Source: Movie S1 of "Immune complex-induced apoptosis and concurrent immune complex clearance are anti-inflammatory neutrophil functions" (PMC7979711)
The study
The authors isolate neutrophils from human blood, stimulate them with insoluble immune complexes (iICs; human serum albumin bound by rabbit anti-albumin IgG), and study how the cells respond to the complexes.

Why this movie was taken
To follow living neutrophils and the complexes together over time. Freshly isolated neutrophils were incubated with Cell Mask Deep Red, a plasma membrane dye (shown in blue), and allowed to attach to glass coverslips at 37 °C. Fluorescently labelled iICs (shown in red) were added at time 0. No inhibitor is mentioned for this movie. Single panel, spinning disc confocal, 60x objective, roughly 2 images per minute; the printed clock runs from 00:00 to 19:50 min. Scale bar 5 µm. In the first frame, printed arrows mark one neutrophil and a red clump labelled external iICs; several other cells are in the field.

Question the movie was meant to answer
After iICs are added, how do the membrane dye signal and the iIC signal change over time, and where are they relative to each other?

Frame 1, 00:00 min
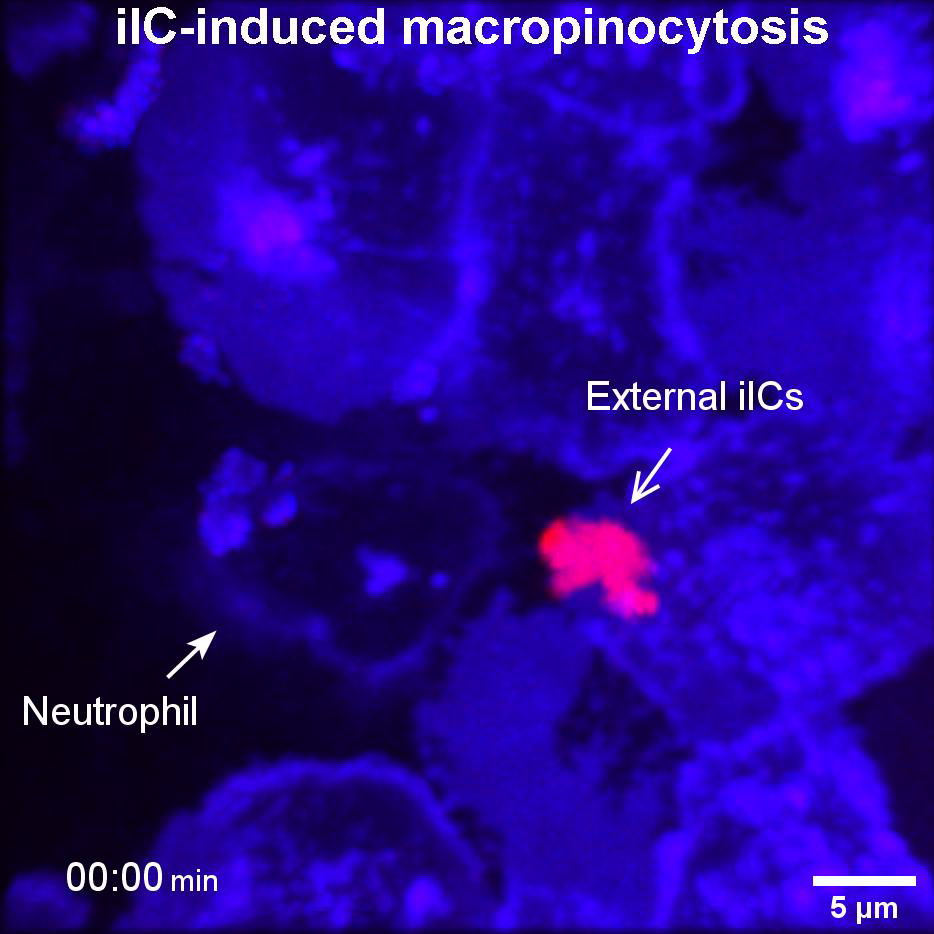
Human neutrophils clear antibody-coated material. Their Fcγ receptors bind clustered IgG, here rabbit anti-albumin on human albumin, and in other work FcγRIIa crosslinking activates Syk and PI3K (PMC8155622), with actin remodelling, oxidant production and degranulation. Uptake can follow several routes: phagocytosis, in which membrane zips tightly around a particle; macropinocytosis, in which ruffles become cups that close around fluid (PMC4179697); or smaller-scale, actin- and raft-dependent endocytosis of complexes (PMC8352912). The printed title names macropinocytosis. The membrane dye and labelled complexes can test whether membrane is internalised, and whether complexes travel with it or stay outside.

At time 0 the neutrophils have already settled on the glass, and several have spread into broad, flat sheets, so adhesion has partly activated them before any response to complexes. The marked neutrophil, about 15 µm long, has a faint membrane outline and a mostly dye-poor interior. It already holds a dye-rich central patch, probably internal or folded membrane; a granular cluster at one edge could be folds or loose dye-stained material. The main iIC aggregate, roughly 5 µm across, lies about 2 µm beyond this cell and against a neighbour, with no visible membrane cup around it. On the cells themselves the iIC channel mostly follows the dye in proportion, with at most a slight excess in the brightest core of one spread cell, so this overlap is not evidence of binding. One optical plane cannot establish uptake.

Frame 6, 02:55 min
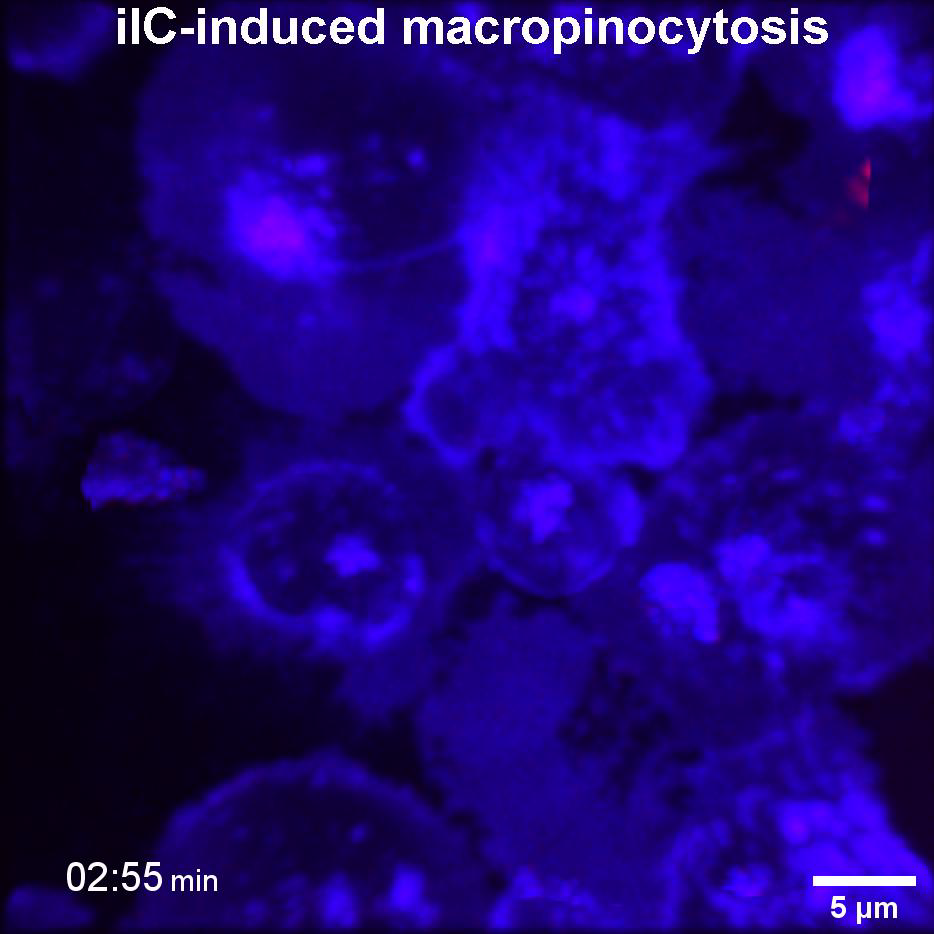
The neutrophils are remodelling their surfaces, but these frames do not show them holding on to the complexes. The large iIC aggregate has left its starting position by 00:35, and other aggregates appear beside or over cells in single frames and then vanish, so most are probably drifting or touching only briefly. The granular dye-stained cluster at the marked cell's edge also moves off by 00:35, so it was probably loose material.

Membrane changes become clear after about 01:45. The marked neutrophil's dye-labelled rim brightens and tightens into a ring about 9 µm wide, while its dye-rich central patch persists. Dye across the field has meanwhile faded by about a fifth, probably through bleaching, so the brighter rim reflects a real local gain of membrane. The cell above and beside it pushes out rounded, dye-rich lobes, probably actin-driven ruffles. By 02:20 a round body about 8 µm across, with a dye-rich core, has appeared between them. It could be a large protrusion or vacuole, or a newly settled neutrophil; neither it nor the lobes contain clear iIC signal.

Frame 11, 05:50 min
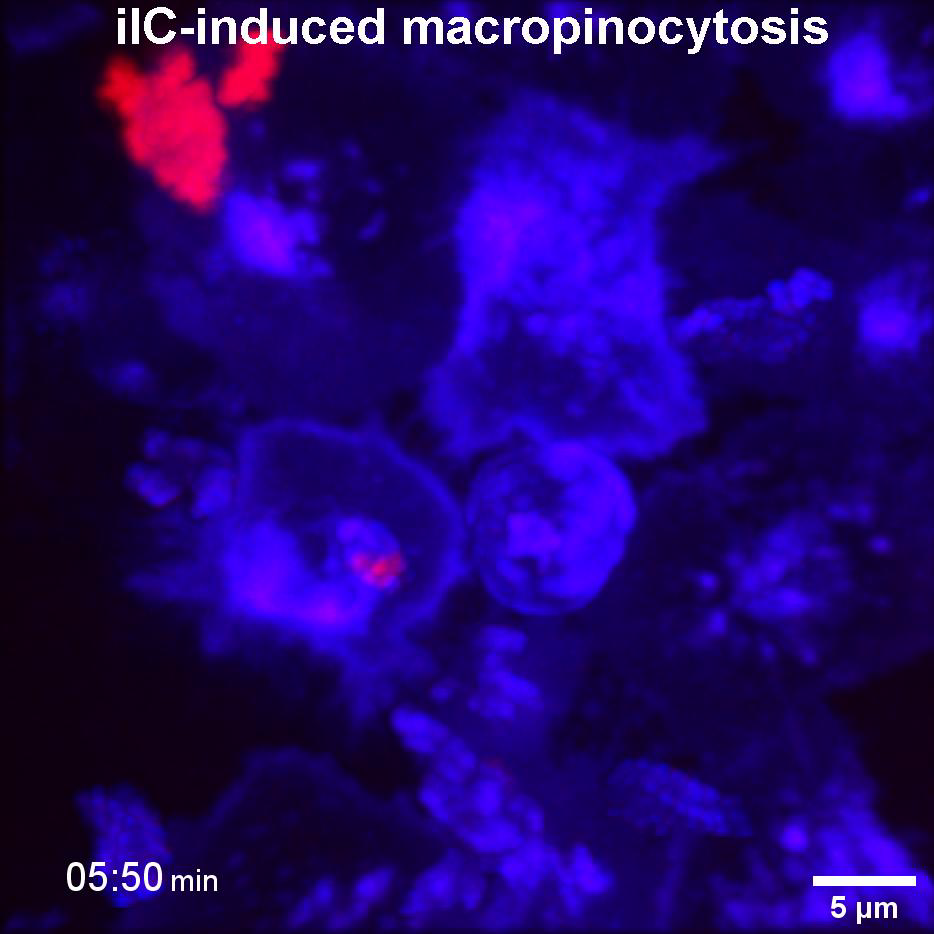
The neutrophils are ruffling, gathering membrane into a few active zones, which probably reflects local actin assembly pushing up folds. In the marked cell, the authors' "membrane ruffling" marks at 03:30 cover two sites on the ring and the central patch, and their arrows at 04:40 point to the same three. From 04:05 the ring thickens on one side, then by 05:50 it loses its outline as dye-rich membrane piles up there, while a thin outer margin spans about 11 µm. The upper cell starts a different structure: by 04:40-05:15 its folds surround a dye-poor hollow about 2 µm wide, possibly an early circular ruffle.

Complexes and membrane clearly coincide in the marked cell at 05:50, when grainy iIC signal overlies part of the central patch. An iIC-bearing string of dye-stained clumps had just passed along the cell's edge, so the signal could be captured material or a fragment lying on top. Smoother iIC-channel signal also starts to rise in the dye-rich pile from 05:15, but only where the dye display is saturated, so bleed-through is possible. A larger aggregate now overlaps a neighbour at the upper margin without an evident cup.

The round body has persisted at about 8 µm with a fuller rim, favouring a separate, newly settled neutrophil over a vacuole.

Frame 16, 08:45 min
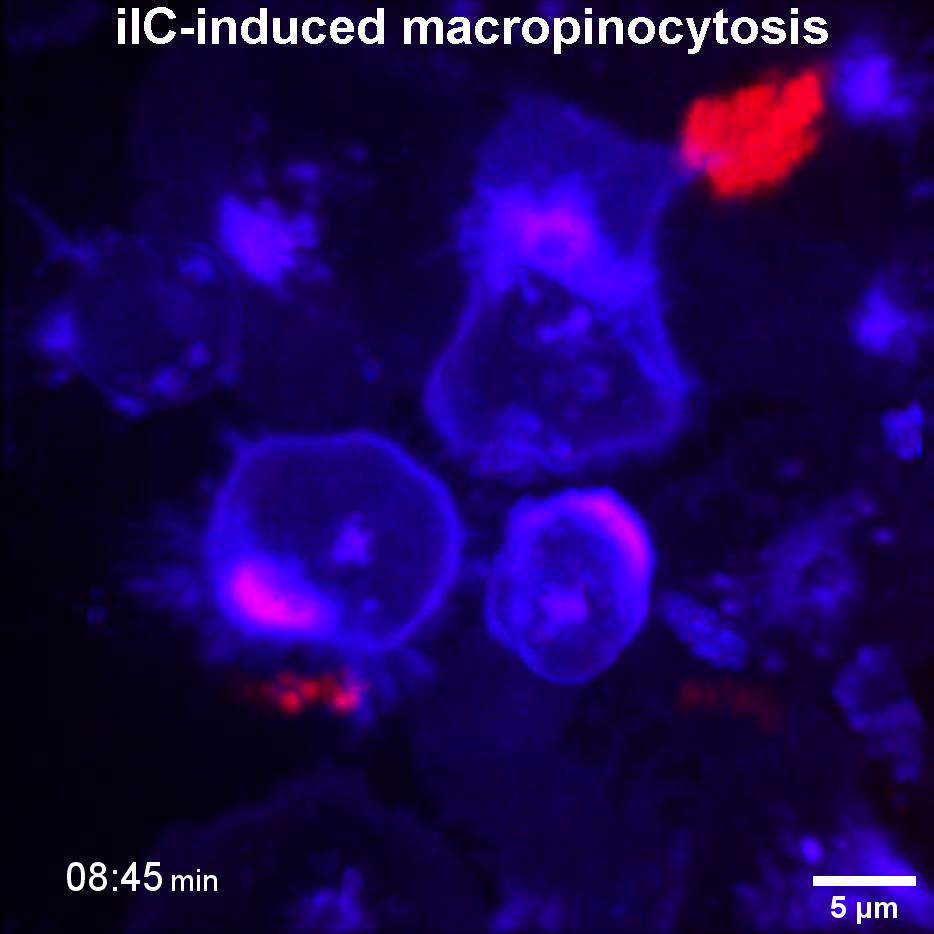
The neutrophils concentrate membrane into poles and rings, and iIC-channel signal rises with the densest membrane. In the marked cell, the dye-rich pile compacts from 07:00 and the channel climbs through 08:45, while its ring, now about 12 µm wide, sharpens. The round cell grows a matching crescent on one side and shifts away from its neighbour, which supports its being a separate cell.

A large aggregate swept over the marked cell at 06:25 and was gone by 07:00, and a small one lies beside the pole at 08:45, so complexes could have been left on Fcγ receptors there. However, the smooth signal had begun before that sweep. It exceeds what the dye predicts only where the dye display is saturated, and the pole's measurable edges show no clear excess, so stacked membrane and bleed-through could explain much of it. The grainy signal on the central patch at 05:50 did not last, so it was probably a fragment lying on top.

The upper cell gives the clearest macropinocytic candidate. Its hollow is ringed by thickening membrane and narrows from about 2.3 µm at 07:00 to 1.3 µm at 08:45, as a circular ruffle would when it contracts. The big aggregate moves past this cell without evident engulfment. A faint rounded neutrophil beside the far-left spread cell has sharpened without building a pole, so polar piling is not shared by every cell.

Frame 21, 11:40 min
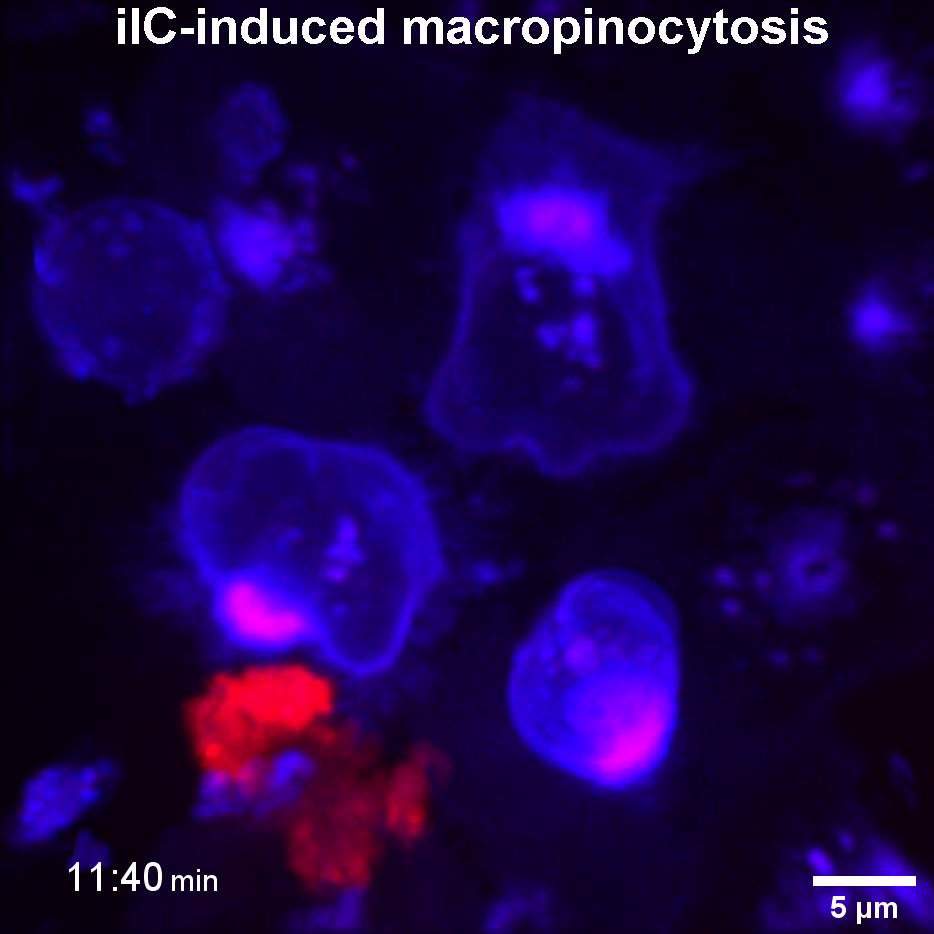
The neutrophils keep membrane and iIC-channel signal together in compact zones, which the authors label "internalised iICs" in three cells at 10:30. The upper cell's ring tightens further: its hollow shrinks from about 1.2 µm at 09:20 to 0.5 µm at 10:30 and is nearly filled by 11:05. This gradual narrowing fits a ruffle cup closing, although the ring could also collapse, and sealing around cargo cannot be seen. Discrete dye-positive bodies beside it suggest internalised membrane, but mostly lack clear iIC signal.

In the marked cell the double-positive zone stays at one pole while the thin rim bulges on either side, leaving a two-lobed outline by 11:40. Large aggregates reach that pole at 11:05, but its signal hardly changes and no cup forms around them. Small iIC-positive spots now emerge beside the central dye patch by 11:05-11:40. They exceed the signal expected from local dye, so they are better candidates for internalised complexes than the smooth pole.

The round cell remodels fastest: its crescent disperses as dye-rich folds fill the cell, then a double-positive zone forms at the opposite end by 11:05 as the cell shifts about 5 µm. A faint aggregate lay against that end at 10:30, so contact with complexes may have oriented the new zone, but repolarisation or rolling could also place it there.

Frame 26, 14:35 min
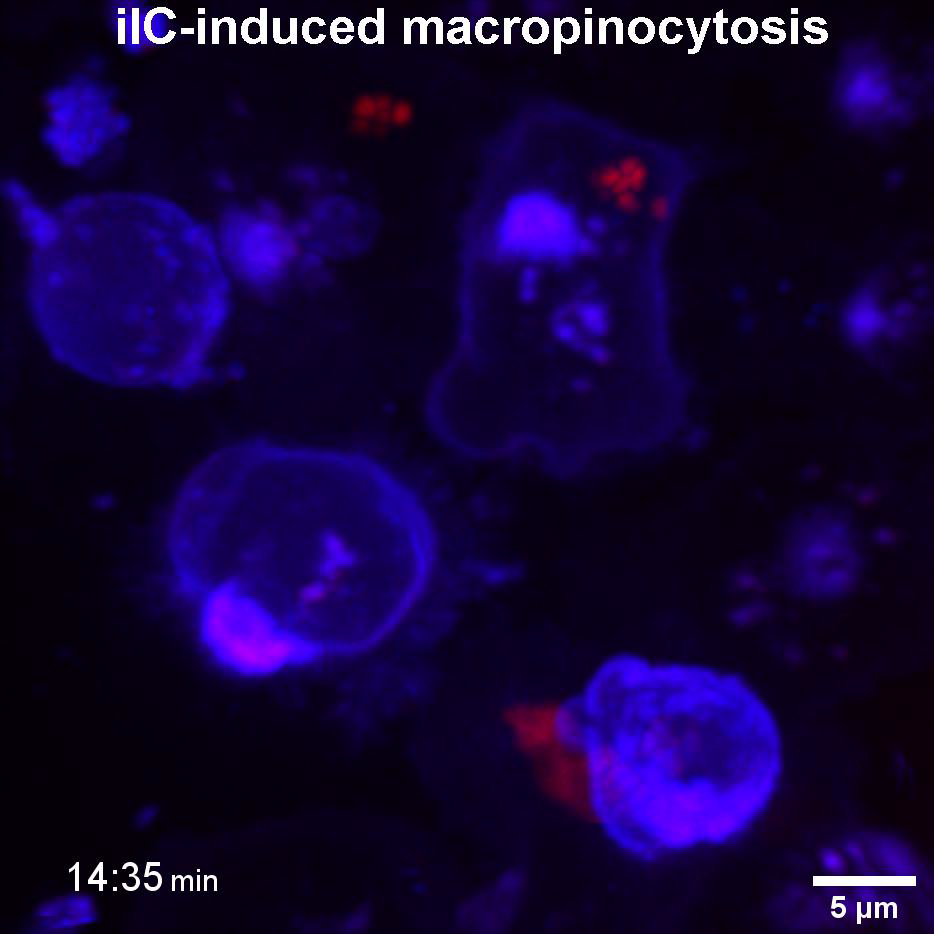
The neutrophils keep reshaping their surfaces, while small iIC foci become distinct from the membrane poles. In the marked cell, spots beside the dye-rich central patch stand out more strongly from 13:25, on dye-positive structures inside the outline. In the round cell, a dye-rich triangular core gains excess iIC signal at 12:15 and still shows it at 14:00, opposite the bright pole. Both are candidates for internalised complexes, perhaps collected in a central endosomal region.

The round cell moves about 5-6 µm with its double-positive pole in front, which favours polarised movement over rolling. A large aggregate presses against that pole from 12:50 to 13:25 without an evident cup, so it could have supplied complexes. A smooth, dye-poor bulge at the opposite end at 14:00 is probably a pressure-driven bleb; by 14:35 it has mostly gone and dye-rich wrinkles cover the cell. Its polar iIC-channel signal then drops sharply, which could mean loss of complexes, unfolding of stacked membrane or tilting.

The marked cell loses its two-lobed outline by 12:15, then forms brief smooth bulges. Its pole persists, but the iIC-channel peak has fallen by about a third by 14:35 while the dye display stays saturated, so true separation there cannot be judged. In the upper cell, the dye-rich mass compacts and loses iIC signal; a dye-lined ring about 2-3 µm wide, clear from 12:15, could be a macropinosome.

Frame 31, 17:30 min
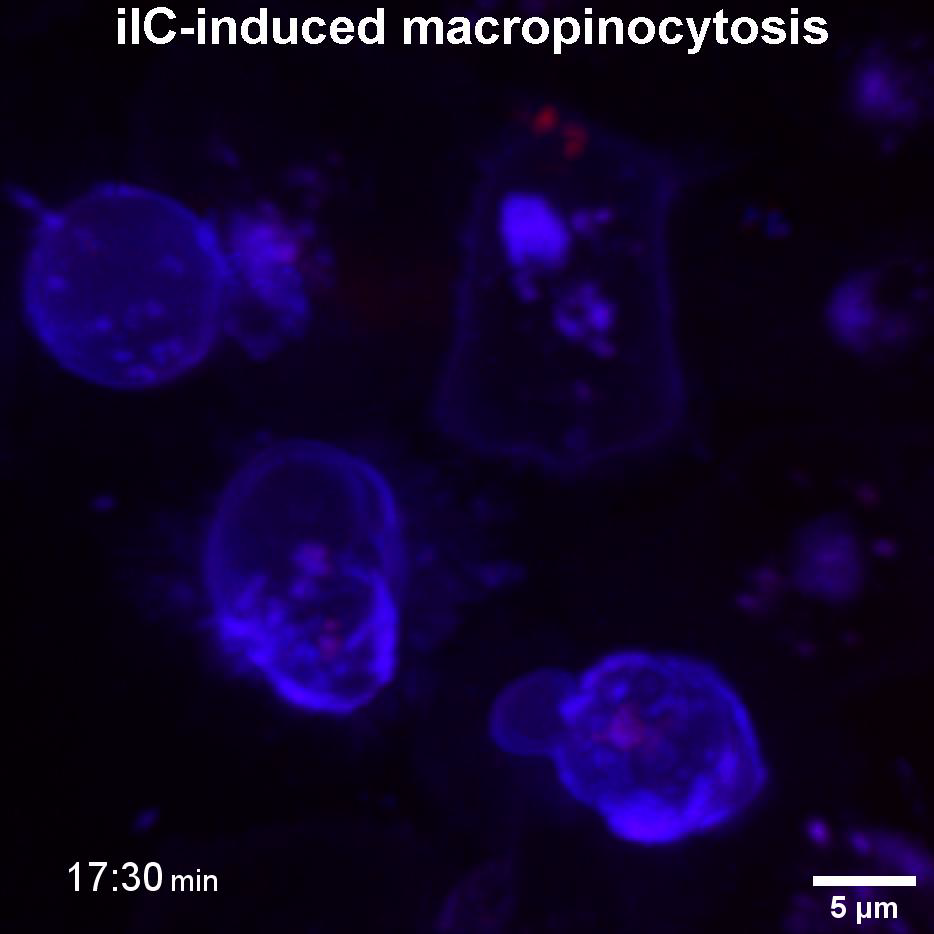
The neutrophils now unfold their membrane piles, while compact iIC signal remains inside their outlines. The marked cell's long-lived pole opens from 15:10, when its signal is strongest along a U-shaped margin around a dimmer centre, and by 15:45 it is a rounded body about 5 µm across, filled with folds. These spread over the next minute, and the cell narrows from about 13 to 9 µm. Smooth iIC-channel signal fades with the pile, as expected if much of it came from stacked membrane, whether by bleed-through or as surface-bound complexes. The spots persist beside the central patch and among the folds, still above the level predicted by local dye.

The round cell keeps its central iIC focus through 17:30, on a dye-positive core but away from the brightest membrane, which argues against simple bleed-through. Dye-poor spaces around it could be macropinosomes, gaps between folds or nuclear lobes. A smooth bulge on one side, about 4 µm across, persists for over two minutes, suggesting a bleb whose cortex has not retracted it.

Two comparisons limit the reading. The stationary core of a spread cell has slowly gained similar excess without forming a pole, whereas dye-rich bodies in the rounded cell beside it show little. iIC accumulation therefore varies between cells and need not follow a polar ruffle. The upper cell retains its small dye-lined ring, supporting a vacuole, and external aggregates still come and go without visible engulfment.

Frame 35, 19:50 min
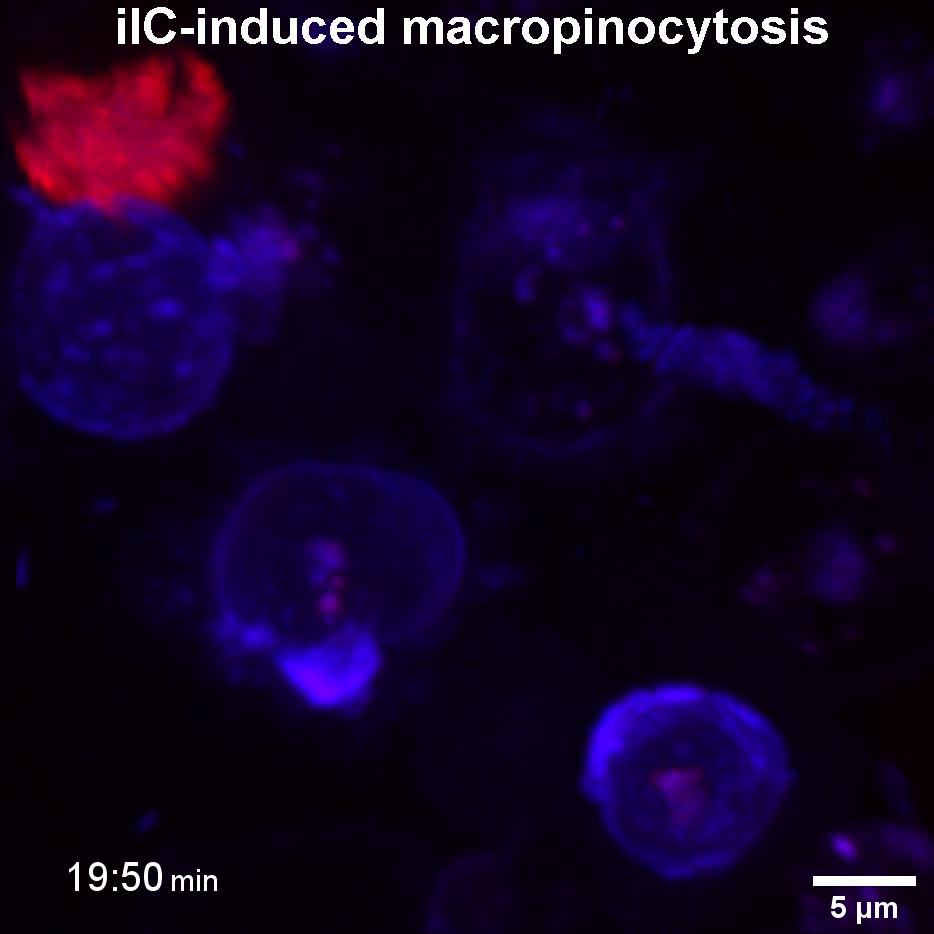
The neutrophils keep refolding their surfaces, while compact iIC foci stay inside their outlines. The marked cell gathers its loosened folds again. By 18:40 they form a dye-rich ring about 5 µm across around a dye-poor centre, probably a ruffle cup or large vacuole, and an iIC spot overlaps its inner edge at 18:40 and 19:15. By 19:50 the ring has become a thick polar cap with a dimmer part still inside it, while the rest of the cell widens to about 12 µm, so the cup may have partly closed, collapsed or tilted. The spots now lie beyond the cap, beside the central patch. They are dye-positive but carry their largest excess of iIC signal so far, which strengthens the case for complexes in internal membrane compartments.

The round cell's bleb first widens to about 6 µm, then merges into a rounded outline by 18:40. A dye-rich crescent forms on that side by 19:15, consistent with actin rebuilding the cortex and ruffling there. Its central iIC focus persists throughout.

The upper cell's membrane pile fades, though defocus may contribute, while its small dye-lined ring remains with little iIC excess. A 10 µm aggregate abuts the leftmost cell, which has spread to about 10 µm, yet no cup forms and its many dye-rich bodies show no comparable foci. No large aggregate is seen to enter a cell; smaller pieces are the likelier cargo, although their entry was never directly seen.

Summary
Neutrophils sense antibody-coated material through Fcγ receptors. In other work, FcγRIIa activates Syk and PI3K (PMC8155622), and ruffles can become cups that close into macropinosomes (PMC4179697). Here, already adherent cells remodelled their surfaces within minutes of iIC addition. By 02:55 the marked cell had tightened its rim, by 05:50 it was piling membrane on one side, and by 08:45 it had a compact pole. The round cell formed a matching crescent. In the upper cell, a ring of membrane narrowed around a hollow from about 2.3 µm at 07:00 to 0.5 µm at 10:30, the movie's best candidate for a closing macropinocytic cup. The authors labelled the dense zones of these three cells internalised iICs at 10:30. The poles then opened: the round cell lost polar iIC signal by 14:35 and the marked pole unfolded from 15:10. Small iIC foci appeared on dye-positive central structures by 11:05-12:15 and remained to 19:50. Large aggregates touched cells and moved on without visible engulfment. Because sealing and cargo entry were not seen, macropinocytosis is plausible rather than shown.

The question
The movie answers this partly. Membrane gathers in ruffles (03:30-05:50), then compact poles and a narrowing ring (07:00-11:40) that later loosen, while the marked cell builds a new ring and cap (18:40-19:50). The flat sheets fade throughout, with median dye signal falling about eightfold, probably mostly by bleaching, so their fading does not show transfer of membrane into ruffles. iIC signal begins mainly in external aggregates, rises in the dye-rich poles from 05:15 to 11:40, and ends as small foci inside two outlines, away from the brightest folds but still on dye-positive structures. The foci best support uptake because they exceed the signal expected from local dye. The smooth polar overlap is weaker evidence: it exceeds that level clearly only where the dye display is saturated, so bleed-through or surface-bound complexes could contribute. A spread cell's core also gains excess without a pole, whereas the late-settling leftmost cell gains little. One optical plane, slow sampling and no iIC-free control leave entry, its route and the cause of ruffling unproven.

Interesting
1. The marked cell keeps one dye-rich pole from 07:00 to about 15:10, then builds another cap near the same side. It may be a stable ruffling front or a uropod; the round cell's advance with its double-positive pole in front favours a front there. Confidence is moderate for persistence, low for identity. Image F-actin, a PI3K-lipid probe and a uropod marker, with and without iICs.

2. The late iIC foci gather on or beside a dye-positive central patch that each cell already had before its foci appeared. Endocytosed complexes might be delivered to a central endosomal region; alternatively, bleaching of the membrane dye may make a weak earlier signal easier to see. Confidence is low to moderate. Image z-stacks, add anti-rabbit IgG to unpermeabilised cells to mark external complexes, include fluid-phase dextran, endosome and centrosome markers, and image each dye alone.

3. Grainy clumps carry dye with little iIC signal (05:50, 19:50), while other aggregates show almost only iIC signal. They could be dye-stained debris or platelets, or moving aggregates caught in one of two sequential exposures. Confidence is low. Use simultaneous two-camera imaging and a platelet marker.

